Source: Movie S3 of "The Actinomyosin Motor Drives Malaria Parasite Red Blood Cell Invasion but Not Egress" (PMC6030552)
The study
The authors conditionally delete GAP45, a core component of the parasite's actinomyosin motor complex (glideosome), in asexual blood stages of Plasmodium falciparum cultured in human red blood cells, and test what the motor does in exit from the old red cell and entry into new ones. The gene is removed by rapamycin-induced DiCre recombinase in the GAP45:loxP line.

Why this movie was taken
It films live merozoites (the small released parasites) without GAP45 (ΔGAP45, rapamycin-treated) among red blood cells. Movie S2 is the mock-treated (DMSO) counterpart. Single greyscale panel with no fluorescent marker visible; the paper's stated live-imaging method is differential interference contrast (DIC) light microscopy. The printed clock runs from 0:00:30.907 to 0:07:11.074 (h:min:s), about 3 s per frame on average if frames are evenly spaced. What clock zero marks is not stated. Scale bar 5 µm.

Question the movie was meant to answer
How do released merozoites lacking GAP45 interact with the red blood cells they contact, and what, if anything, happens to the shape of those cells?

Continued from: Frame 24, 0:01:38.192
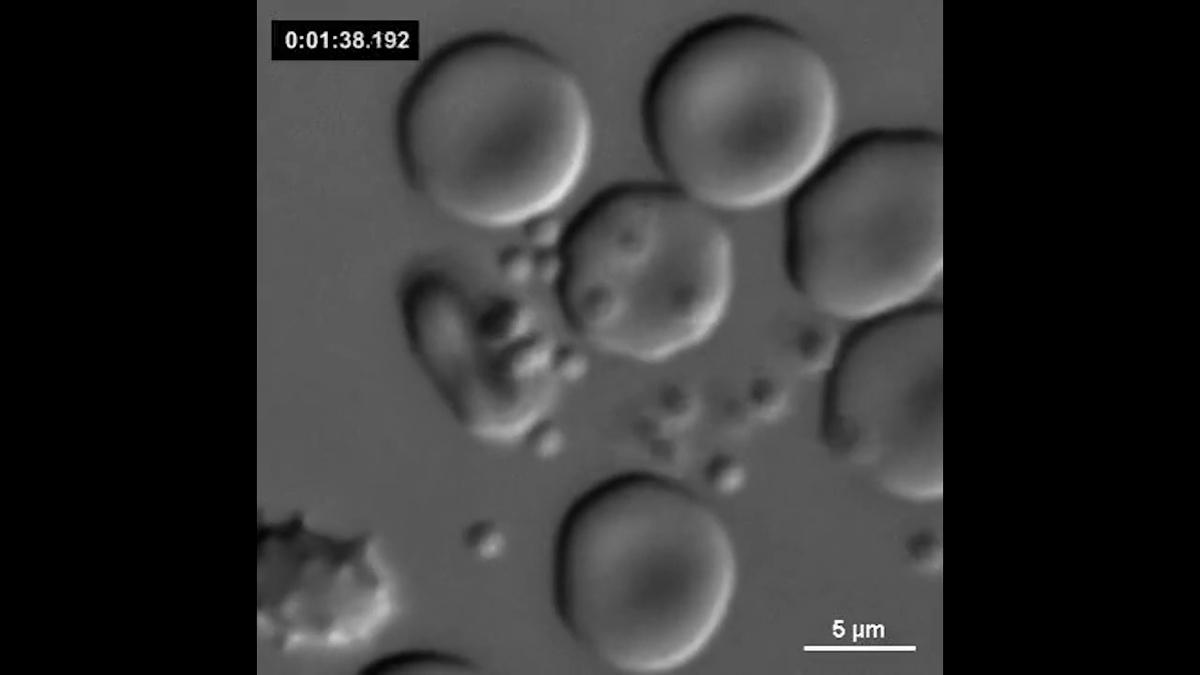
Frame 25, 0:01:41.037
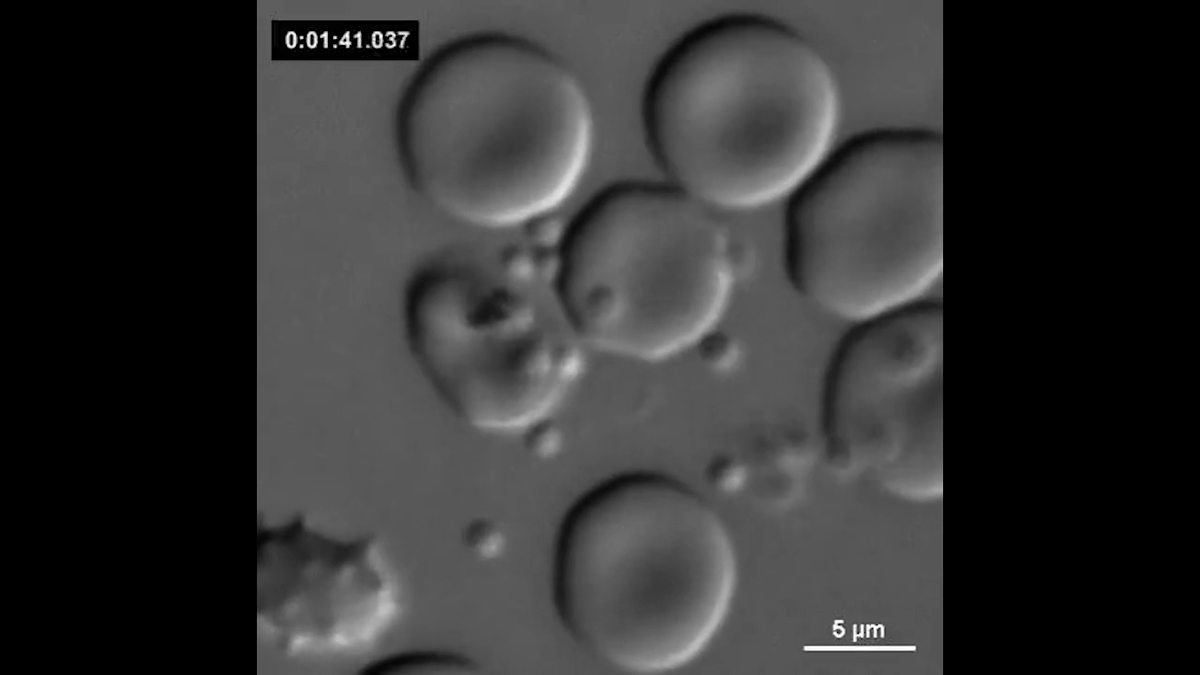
A pulse of flow probably swept the unattached ΔGAP45 merozoites along together, separating real attachment from overlap. Several blurred bodies appear about 4–5 µm farther toward the more distant red cell within 3 s. Individual identities are uncertain, but a shared direction fits passive transport better than gliding. Nearby in-focus merozoites barely move, so they are probably stuck to glass or cells.

On the nearest red cell, two of the three spots vanish while bodies appear outside its opposite edge, so those two were probably parasites passing over or under it. The lower spot stays, strengthening the case for adhesion there. Beside it, the margin straightens into a corner near the wedged merozoites, perhaps because attached parasites hold the membrane, but flow pressing on a tethered cell could do the same.

The more distant cell's new spots are probably arriving parasites. The elongated cell broadens further, probably by tilting, and looks notched at the residual body. No entry or new crenation is visible.

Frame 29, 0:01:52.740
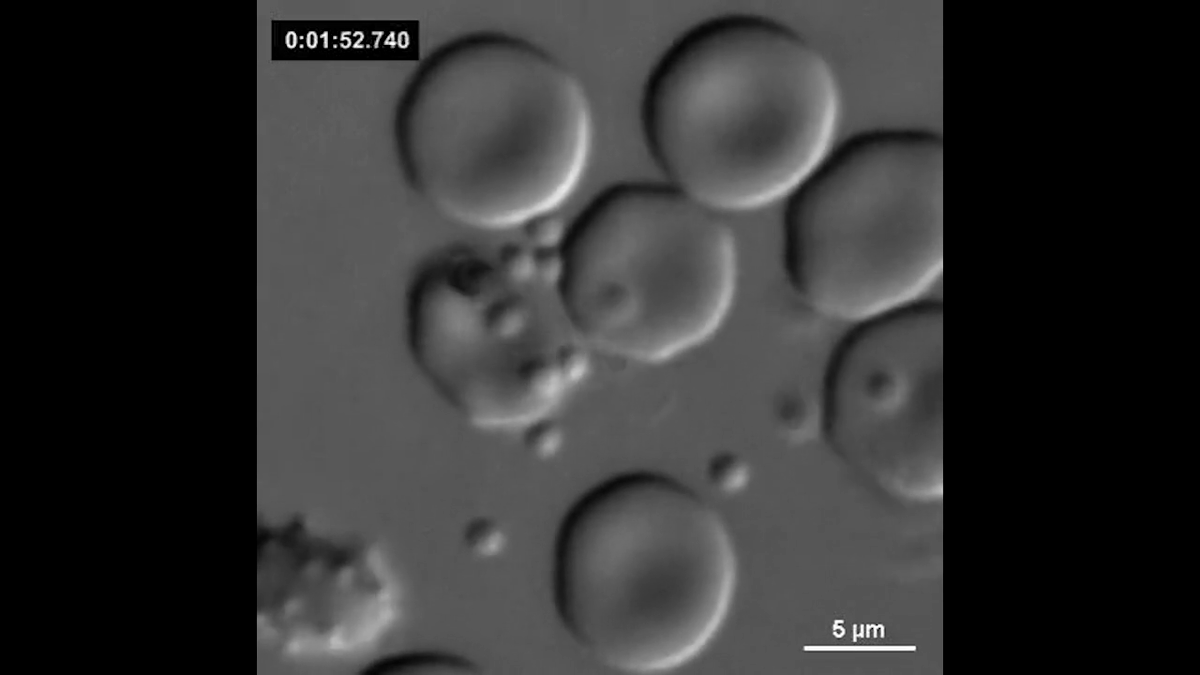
Flow and drift have carried off most loose ΔGAP45 merozoites, leaving a few parasites that probably adhere to red cells without entering. On the nearest cell, the lower spot persists for the full 12 s, moving inward by only about half a micrometre, while its neighbours outside the far edge clear. That supports a merozoite held on the membrane, but the spot softens instead of deepening, so neither progressive wrapping nor entry is evident. The cell keeps its angular margin as the passing bodies leave, so they were not needed to hold that shape.

On the more distant cell, a spot shifts about 2 µm within 3 s, then stays fixed for 9 s, probably a merozoite that has just caught there. Another merozoite reaches the margin and backs off by about 1 µm within 3 s, a weak contact.

The residual body slides along the elongated cell, so its notch there was probably largely overlap. No new crenation appears.

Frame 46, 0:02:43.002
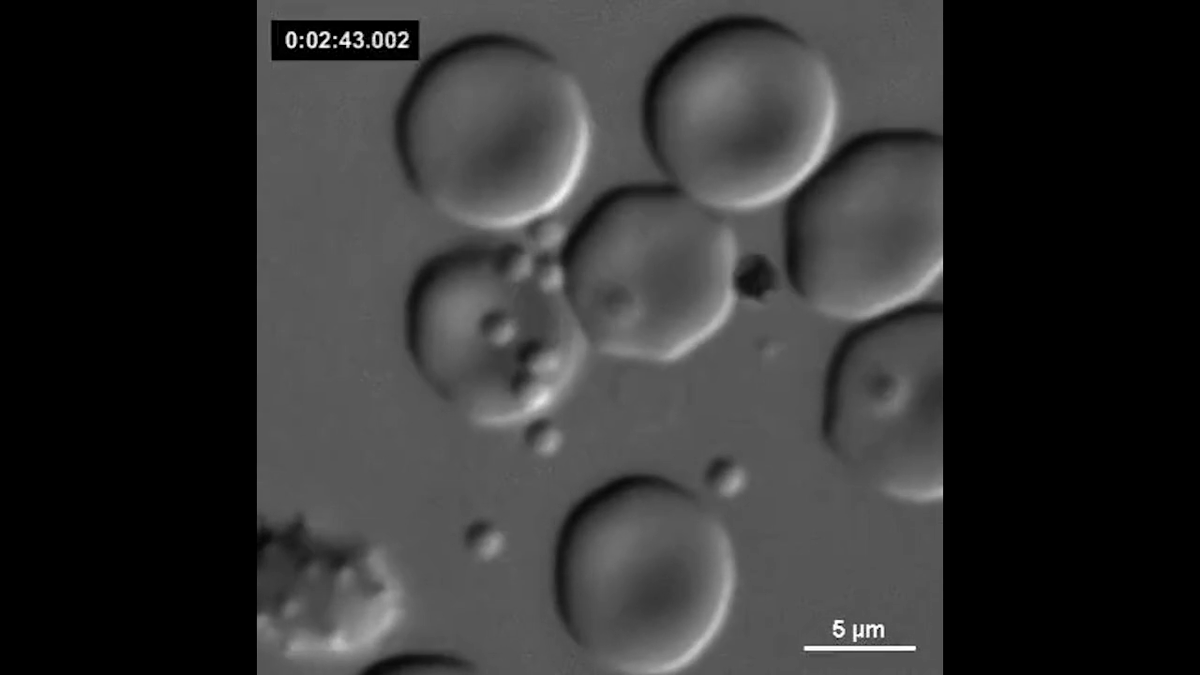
The ΔGAP45 parasites still near the red cells have largely settled into stable contacts, but none enters. The spots on the nearest and more distant cells hold their places for about 50 s, and the one on the nearest cell has probably been at that site since about 0:51. That outlasts a passing overlap and favours merozoites bound by surface ligands, although neither spot deepens into a wrap. In wild-type parasites elsewhere, entry is usually complete well within this time after attachment.

The residual body comes loose, passes over or under the nearest cell and emerges on its far side, some 13 µm away. It has no motor, so such travel by a merozoite need not mean gliding. The remaining blurred, drifting merozoites clear away, while several in-focus ones stay fixed, probably on glass.

The formerly elongated cell, already broad when this interval began, settles into a round, smooth outline although several merozoites still lie on it, so its elongation and creases were probably mostly a red cell standing on edge. It now touches the nearest cell, which looks more angular there, perhaps through mutual pressure or adhesion. No new crenation appears.

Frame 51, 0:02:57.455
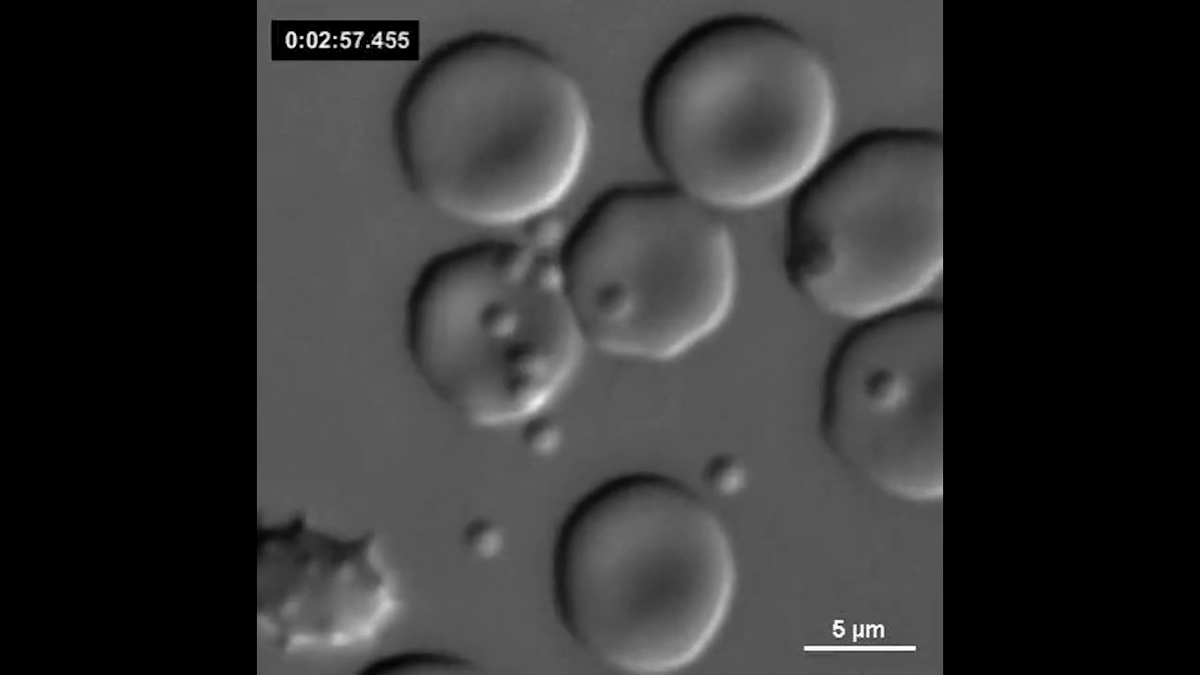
The ΔGAP45 merozoites stay in stable contact with the red cells, and none enters. The spots on the nearest and more distant cells keep their places for another 14 s or so, which further supports attachment by surface ligands. Both look crisper in the last few seconds, but the long-crenated cell's spikes sharpen too, so a small focus shift explains this better than deeper wrapping. The host margins around them show no new pinching or buckling.

The residual body, probably carried passively, drifts about 2.5 µm from the nearest cell to its neighbour, reaches that margin, and within 3 s lies about 1 µm inside the outline. Having no motor or invasion machinery, it acts as a useful control: appearing inside a red cell's outline here means passing over or under it, not entry.

One of the wedged merozoites looks more elongated at the end, perhaps by tilting in place, while its two neighbours hold. No newly crenated cell appears, although these contacts have now lasted over a minute.

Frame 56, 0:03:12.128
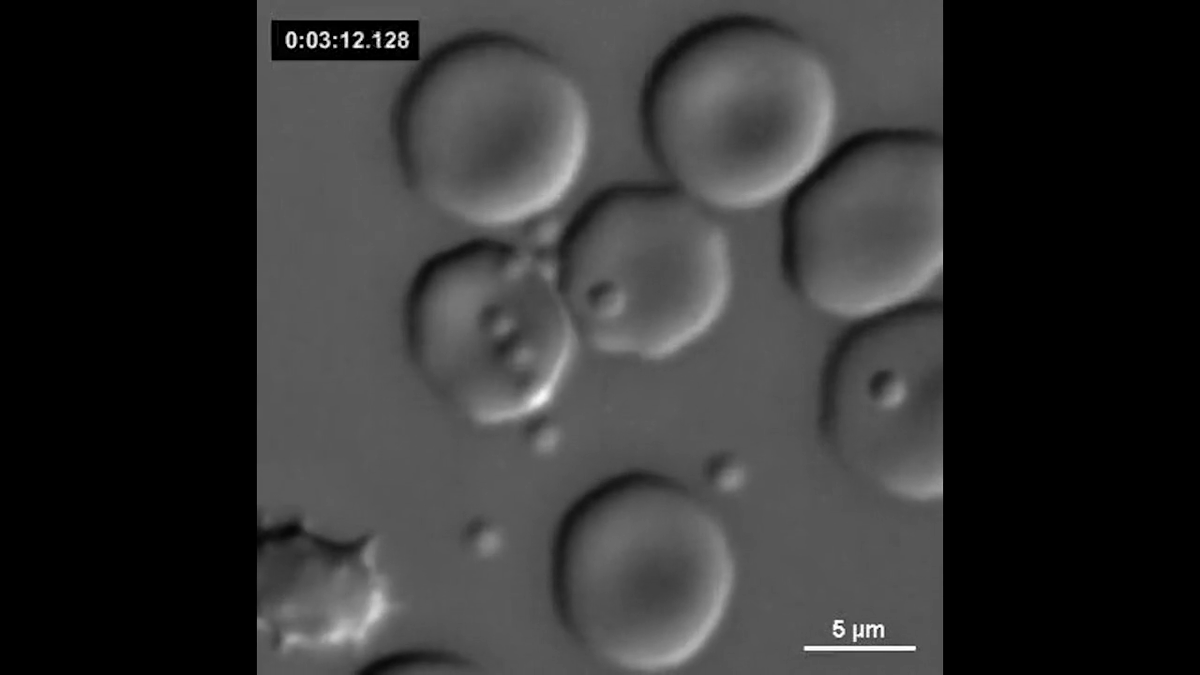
The nearest red cell keeps its attached ΔGAP45 merozoite outside, and any change in its shape is still too slight to call crenation. Its lower corner looks more pointed over roughly 10 s and the membrane beside it runs flat or slightly hollow. The corner and facets were present from the start, though, and the outlines of untouched cells shift a little in the same seconds because the focal plane moves.

That shift helps place the parasites. As focus changes, merozoites stuck to the glass lose about a third of their contrast while the spots on the nearest and more distant cells gain more than half. The spots therefore lie at a different height from the glass, probably on the cells' upper faces, which fits binding to the red cell and not trapping beneath it. The sharper spot is not evidence of deeper wrapping.

The residual body leaves the other cell within 3 s and the margin there is smooth, confirming simple overlap. The elongated wedged merozoite looks compact again, consistent with tilting. The other attached parasites hold, apart from a shift of about half a micrometre on the formerly elongated cell.

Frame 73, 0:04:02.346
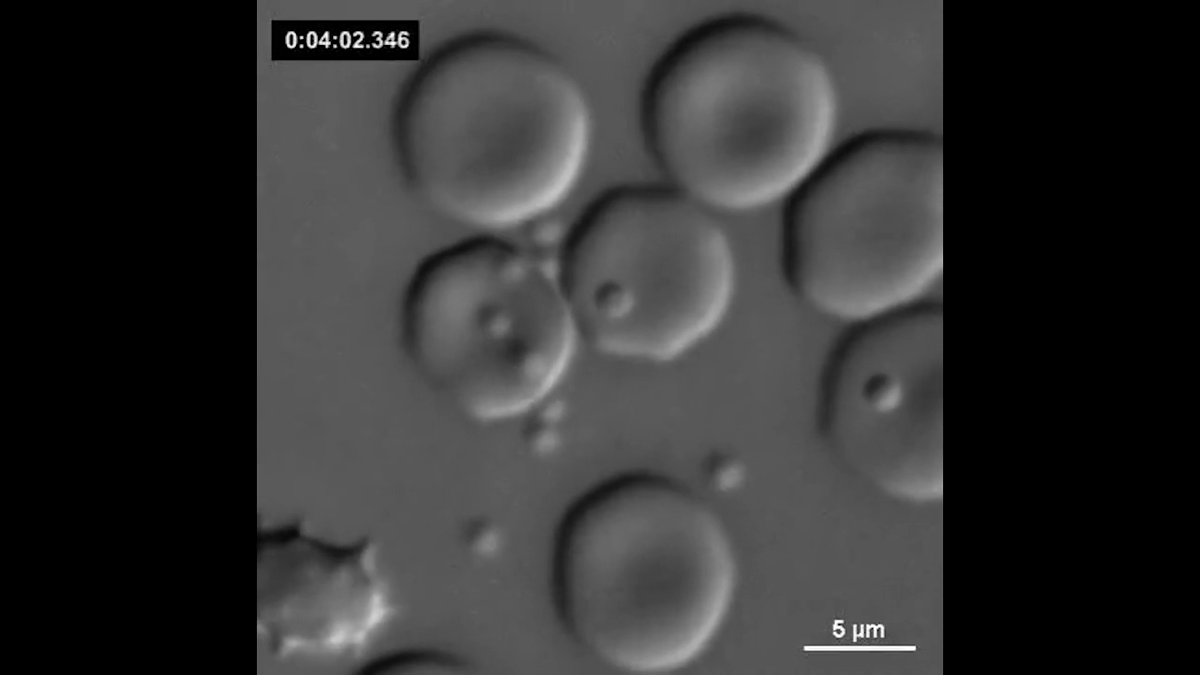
The ΔGAP45 merozoites remain bound without entering, and the nearest red cell barely changes shape. Its lower corner and flattened sides persist, with the corner a little blunter than 50 s ago and no spikes, so nothing yet shows that it is crenating; a stable faceted shape, perhaps held by contact with its neighbours, explains it. Its spot moves only about a third of a micrometre, roughly as the cell itself shifts, so the merozoite is probably riding on the membrane.

Some attachments are looser. On the formerly elongated cell, a merozoite emerges from the lower rim over roughly 20–30 s and comes to rest beside another just outside, so the bright edge there was probably partly parasite overlap. A second creeps nearly 1 µm toward the same rim while its companion holds. Slow slippage of weak adhesions could explain this without motor force. That cell's opposite margin looks slightly more angular, too mildly to call crenation.

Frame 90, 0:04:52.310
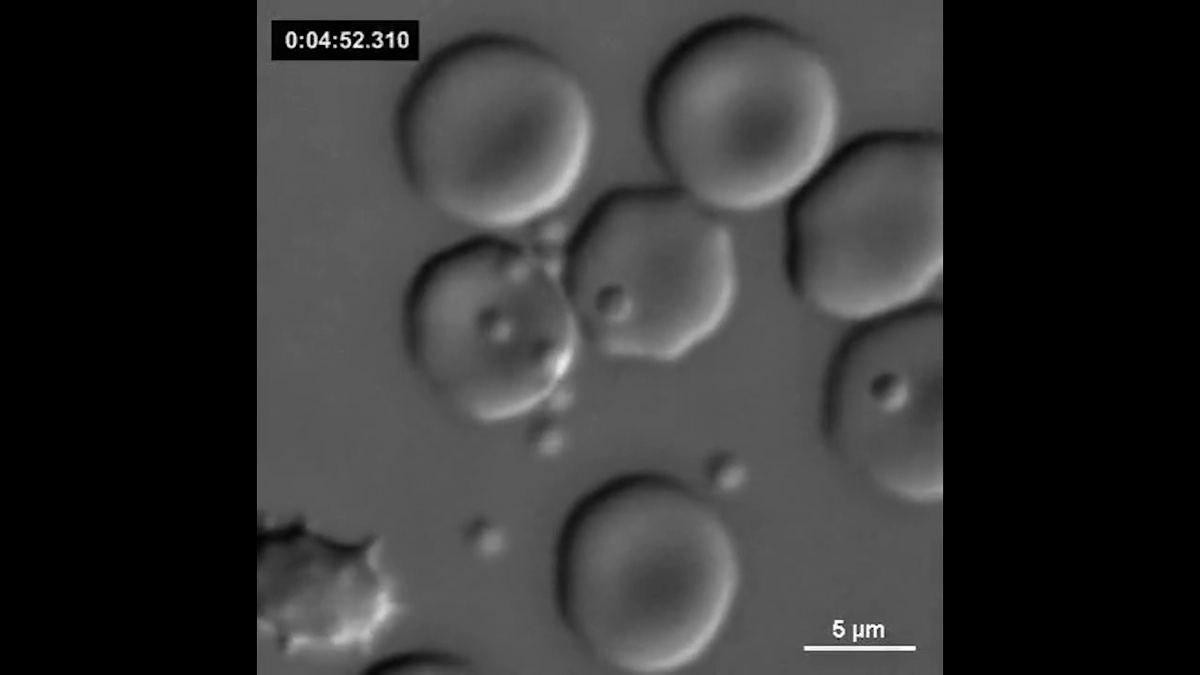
The nearest red cell begins to become more angular while its attached ΔGAP45 merozoite stays outside on the membrane, which may be the first sign of echinocytosis. For the first 30–40 s its outline hardly differs from before. Then the free margin changes from a smooth curve to straighter facets, with a new corner near the upper neighbouring cell and a slightly hollow stretch beside the lower corner. The untouched round cell nearby keeps its smooth outline over the same period, so drying or a change in the medium is a poor explanation. Secreted parasite material and calcium entry could drive it. No true spikes have formed.

On the formerly elongated cell, a merozoite creeps roughly 1 µm to the rim, where the edge brightens, probably from overlap. A companion outside wobbles around the same rim without settling inward, consistent with a loose tether and thermal motion. The fixed spots on the other two cells neither deepen nor show entry.

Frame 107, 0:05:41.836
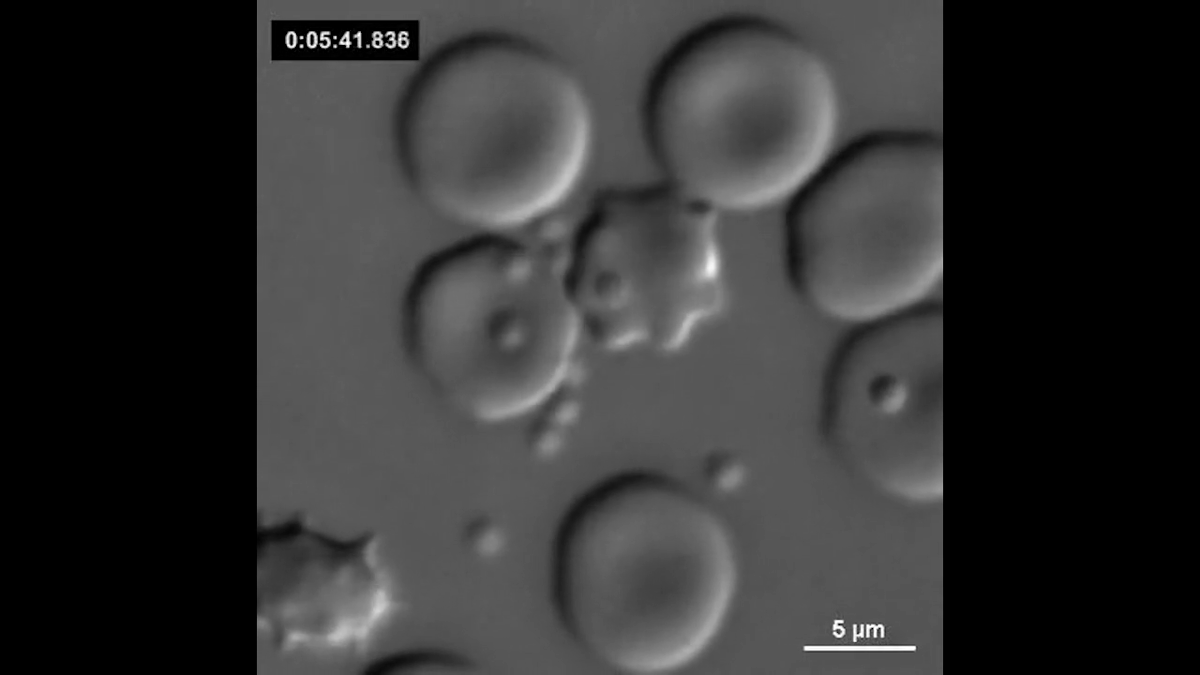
The nearest red cell now undergoes clear echinocytosis, though its ΔGAP45 merozoite shows no visible entry. Its lower corners sharpen and the membrane between them hollows by about 5:13; some 8 s later a projection stands out beside the upper neighbouring cell. In the last 20 s scallops and a notch spread around the free margin and the cell narrows from about 7 to 6.2 µm, as expected if calcium entry drives salt and water loss and remodels the membrane skeleton. The attached parasite shifts by under a micrometre as its host contracts, and its outline softens without a deepening pocket.

Untouched cells keep their shape, which argues against a change in the medium. Two other cells carrying fixed spots also stay uncrenated, so attachment alone seems insufficient; rhoptry secretion into this host is a probable trigger. Elsewhere, chemical or genetic disruption of the actomyosin motor blocks strong deformation and entry but still leaves red cells undergoing echinocytosis (PMC7644091).

On the formerly elongated cell, a merozoite slips out past the rim and the bright edge disappears, confirming overlap rather than entry.

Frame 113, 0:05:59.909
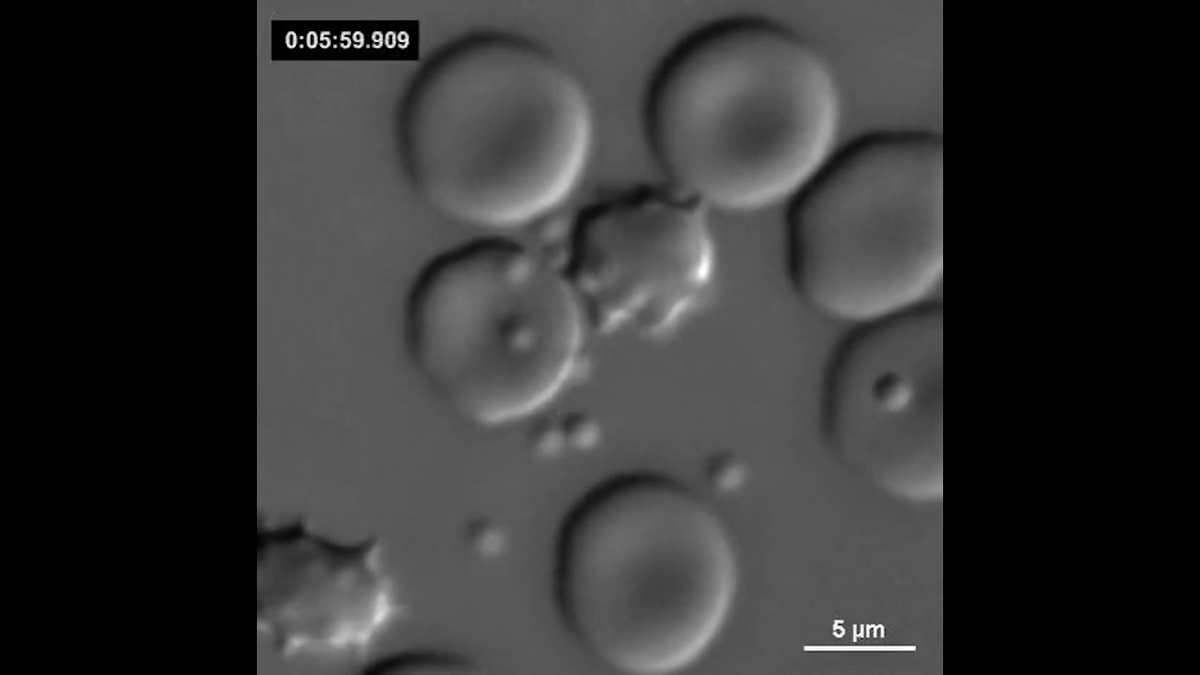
The parasitized red cell's echinocytosis spreads around its whole margin while its ΔGAP45 merozoite still shows no visible entry. The lower scallops become finer and draw inward by roughly half a micrometre. The upper margin, nearly straight until then, turns jagged within about 3 s near the end. Involvement of every side, including the ones far from the parasite, fits a whole-cell response, probably calcium entry with water loss and skeletal remodelling, rather than local pulling at the contact. The upper projection that formed earlier stays against the neighbouring cell as the body narrows, perhaps held by adhesion.

The merozoite shifts about 1 µm toward the cell's edge and blends into the folded surface. It is probably carried by its contracting host, but this relief would now hide a small pocket.

The two cells with fixed spots remain uncrenated. Beside the formerly elongated cell, one merozoite moves about 1 µm away from the rim, while another slips just outside it, so these contacts remain loose.

